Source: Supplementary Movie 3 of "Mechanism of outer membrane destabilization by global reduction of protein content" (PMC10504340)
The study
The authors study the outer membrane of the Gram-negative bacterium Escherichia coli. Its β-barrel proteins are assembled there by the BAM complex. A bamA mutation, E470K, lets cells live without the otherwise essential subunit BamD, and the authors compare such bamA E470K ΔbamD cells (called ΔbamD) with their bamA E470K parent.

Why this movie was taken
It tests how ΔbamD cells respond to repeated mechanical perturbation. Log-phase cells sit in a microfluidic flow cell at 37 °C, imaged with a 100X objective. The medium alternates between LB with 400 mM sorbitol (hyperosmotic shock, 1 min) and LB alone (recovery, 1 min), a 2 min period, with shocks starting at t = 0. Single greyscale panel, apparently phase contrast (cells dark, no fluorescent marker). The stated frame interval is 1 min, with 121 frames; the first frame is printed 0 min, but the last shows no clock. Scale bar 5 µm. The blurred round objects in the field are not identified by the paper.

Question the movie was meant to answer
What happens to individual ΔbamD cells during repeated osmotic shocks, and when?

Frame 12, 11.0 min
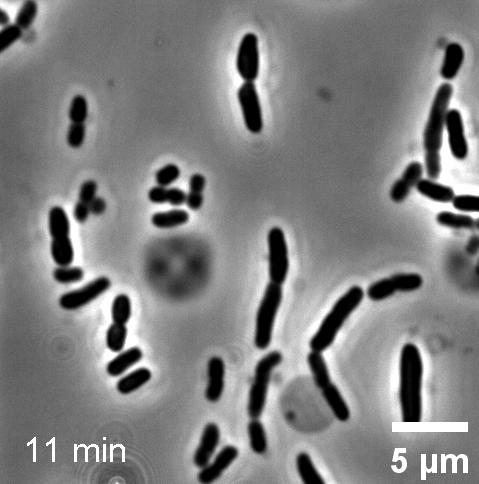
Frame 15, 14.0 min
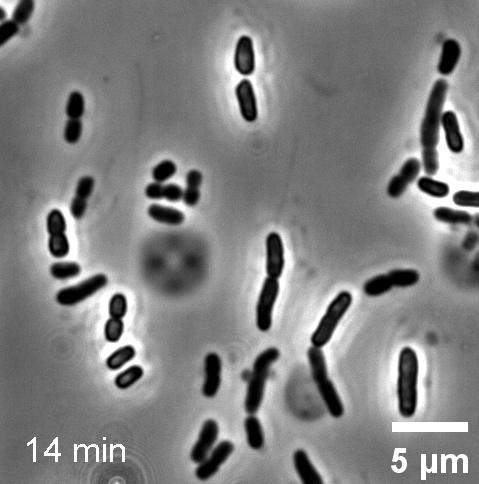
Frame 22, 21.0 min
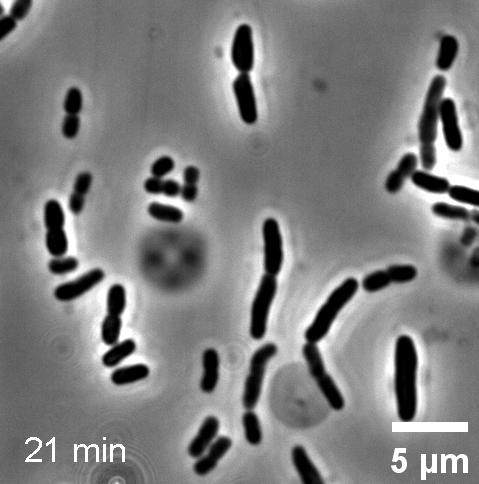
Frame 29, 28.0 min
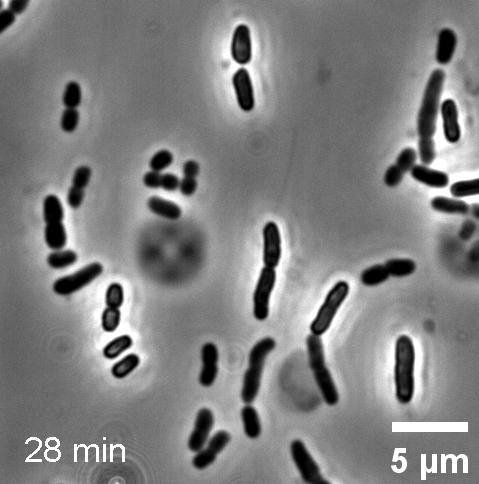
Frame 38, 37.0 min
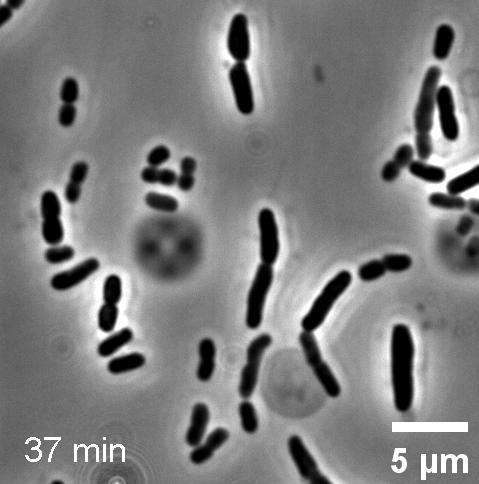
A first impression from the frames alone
The sac appears to need several times more membrane and volume than its rod could supply. Frames: a sphere about 1.2 µm wide gives way to a sac about 2.8 µm wide at 9 min, 3.9 µm at 11 min and about 4.5 µm by 21 min. The attached rod is only roughly 5 by 1 µm and does not visibly shrink. Geometry: a 4.5 µm sphere has about 64 µm² of surface and 48 µm³ of volume, against roughly 15 µm² and 3.5 µm³ for the rod. Even the inner and outer membranes together would fall short. Inference: either the sac is strongly flattened under the chamber roof, or it drew membrane from another source such as excess lipid, stored folds or a neighbouring cell. Much of its solute probably came from the medium, through a transient leak that later resealed, because the rod's own osmoles could hardly fill that volume at LB osmolarity. If confirmed, this is a large membrane surplus or a break-and-reseal event, not simple herniation.

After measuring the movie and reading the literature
Dying bacterium's sac is flat but oversized
When one weakened bacterium burst, a pale sac beside it swelled within about two minutes; it is probably squashed flat in the shallow chamber, so it needs no proven extra membrane, though by our estimate it still holds at least about twice, and later about three to five times, the cell's volume.

Escherichia coli lacking BamD have few outer-membrane proteins and die quickly when sorbitol and LB alternate. The first reader saw one dying rod with a sac apparently too big for it.

The sac is real, but it is one sac among roughly 30 rods. In LB it measures 2.91 µm at 9 min, 3.85 at 11, 4.39 at 21 and at most 4.68 at 37-39 min. The rod is 5.66 by 0.84 µm: about 15 µm² per membrane and 3 µm³. As the sac enlarges, the rod stops plasmolysing and its shortening in sorbitol falls from 14% to 5%. The sac therefore accompanies that rod's death.

Nothing in these movies can measure sac height, membrane identity or leakage; those need a z-stack and dyes. Indirect evidence favours a flattened body. The paper used shallow CellASIC plates and treats wall-less cells there as one cell width tall. The sac's rim is nearly as sharp as a focused rod's, unlike the out-of-focus pillars. The radial profile is ambiguous. The round blurred objects are pillars and do not pulse.

Flattening removes most of the membrane puzzle. Over plausible heights, rim shapes and radius errors, the sac needs 0.67-1.08 of the rod's two membranes at 11 min and 1.0-1.5 at 37 min. The surplus exists only for a square rim or at the upper end of the ranges. I withdraw my earlier figure of 1.4. What remains is that a single membrane is not enough.

The volume argument is sturdier. Every case tried leaves the sac at 1.7-3.6 rod volumes at 11 min and 2.6-5.4 at 37 min. The rod's solutes could hardly fill that, so entry of medium solute is likely. That is inference; neither leak nor resealing was seen. The continued response to each shock shows only that the sac stays largely closed on the scale of a minute.

A pale sac also appears abruptly beside a ΔbamD rod on agarose without shocks, where Fig 2a marks it as lysis. It is smaller than one membrane's worth, so the excess repeats in 0 of 2 other movies. The parent movie shows no sac in 22 sampled frames. Figs 4a and S3b plot viability only, and Fig 5 draws no sac.

The nearest paper opened, PMC8372035, describes bulging and lysis under a beta-lactam, with fixed membrane area limiting the bulge. What is left as new is one measured sac that goes on cycling after its rod has died. This is a modest new case of a known process.

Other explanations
1. Free sphere about 4.5 µm wide. Against: sharp rim in the rods' focal plane, shallow trap. Not excluded by the profile alone. About 10%.

2. Simple herniation of one membrane with no outside solute. Against: area above one membrane and volume above one rod in every case tried; ΔbamD outer-membrane rest size only about 1.1 times turgid. About 5%.

3. Foreign vesicle merely touching the rod. For: a small body was there from frame 1, before the rod died. Against: the jump coincides with the rod's loss of osmotic response, and the sac stays beside the same rod for about 110 min. About 10%.

4. Membrane from neighbours. A vesicle of about 1 µm near the left rod is lost from view around frames 16-18 as the sac grows over its position; it adds only about 3 µm². The upper chain rod still plasmolyses late (a check and supplied frames), but shared outer membrane along the chain is possible. Possible contributor, about 25%.

5. Pillar or focus artefact. Pillars do not pulse. Under 2%.

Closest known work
NEAREST, opened: PMC8372035. E. coli under cephalexin bulges, swells and lyses; its model keeps membrane reference area fixed, so that area limits bulge size. Same: a membrane bulge at lysis. Different: drug-made wall defect; the passages read describe bulge then lysis, not a sac still cycling with osmolarity two hours later.

PMC10504340 (source, opened): a similar sac marked as lysis in Fig 2a, not measured.

PMC9111525 (opened): Tol-Pal and lysis; keyword passages contained nothing on such sacs.

Abstracts only: PMC4834629 (explosive lysis, fragments become vesicles); PMC6463199 and PMC7264237 (giant protoplasts and spheroplasts).

LEFT AS NEW: one measured example of a flattened post-lysis sac that keeps responding to osmotic cycles in a ΔbamD cell.

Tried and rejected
AGAINST MY EARLIER READING: a 1.4-fold membrane surplus at the peak. Varying height, rim shape and radius gives 1.0-1.5, so it is withdrawn. At 11 min no surplus is needed.

Also against or unusable: sorbitol profiles are darker at the rim than a uniform disc predicts; the sac rim is somewhat blurrier than a rod's; the Movie 2 sac is smaller than one membrane; most dying rods have no large sac. Integrated contrast was spoiled by halos. Early sorbitol circle fits were poor. Automatic Movie 2 segmentation failed. First rod segmentation merged two rods. Drift of about 46 by 22 px was handled by frame-by-frame fits.

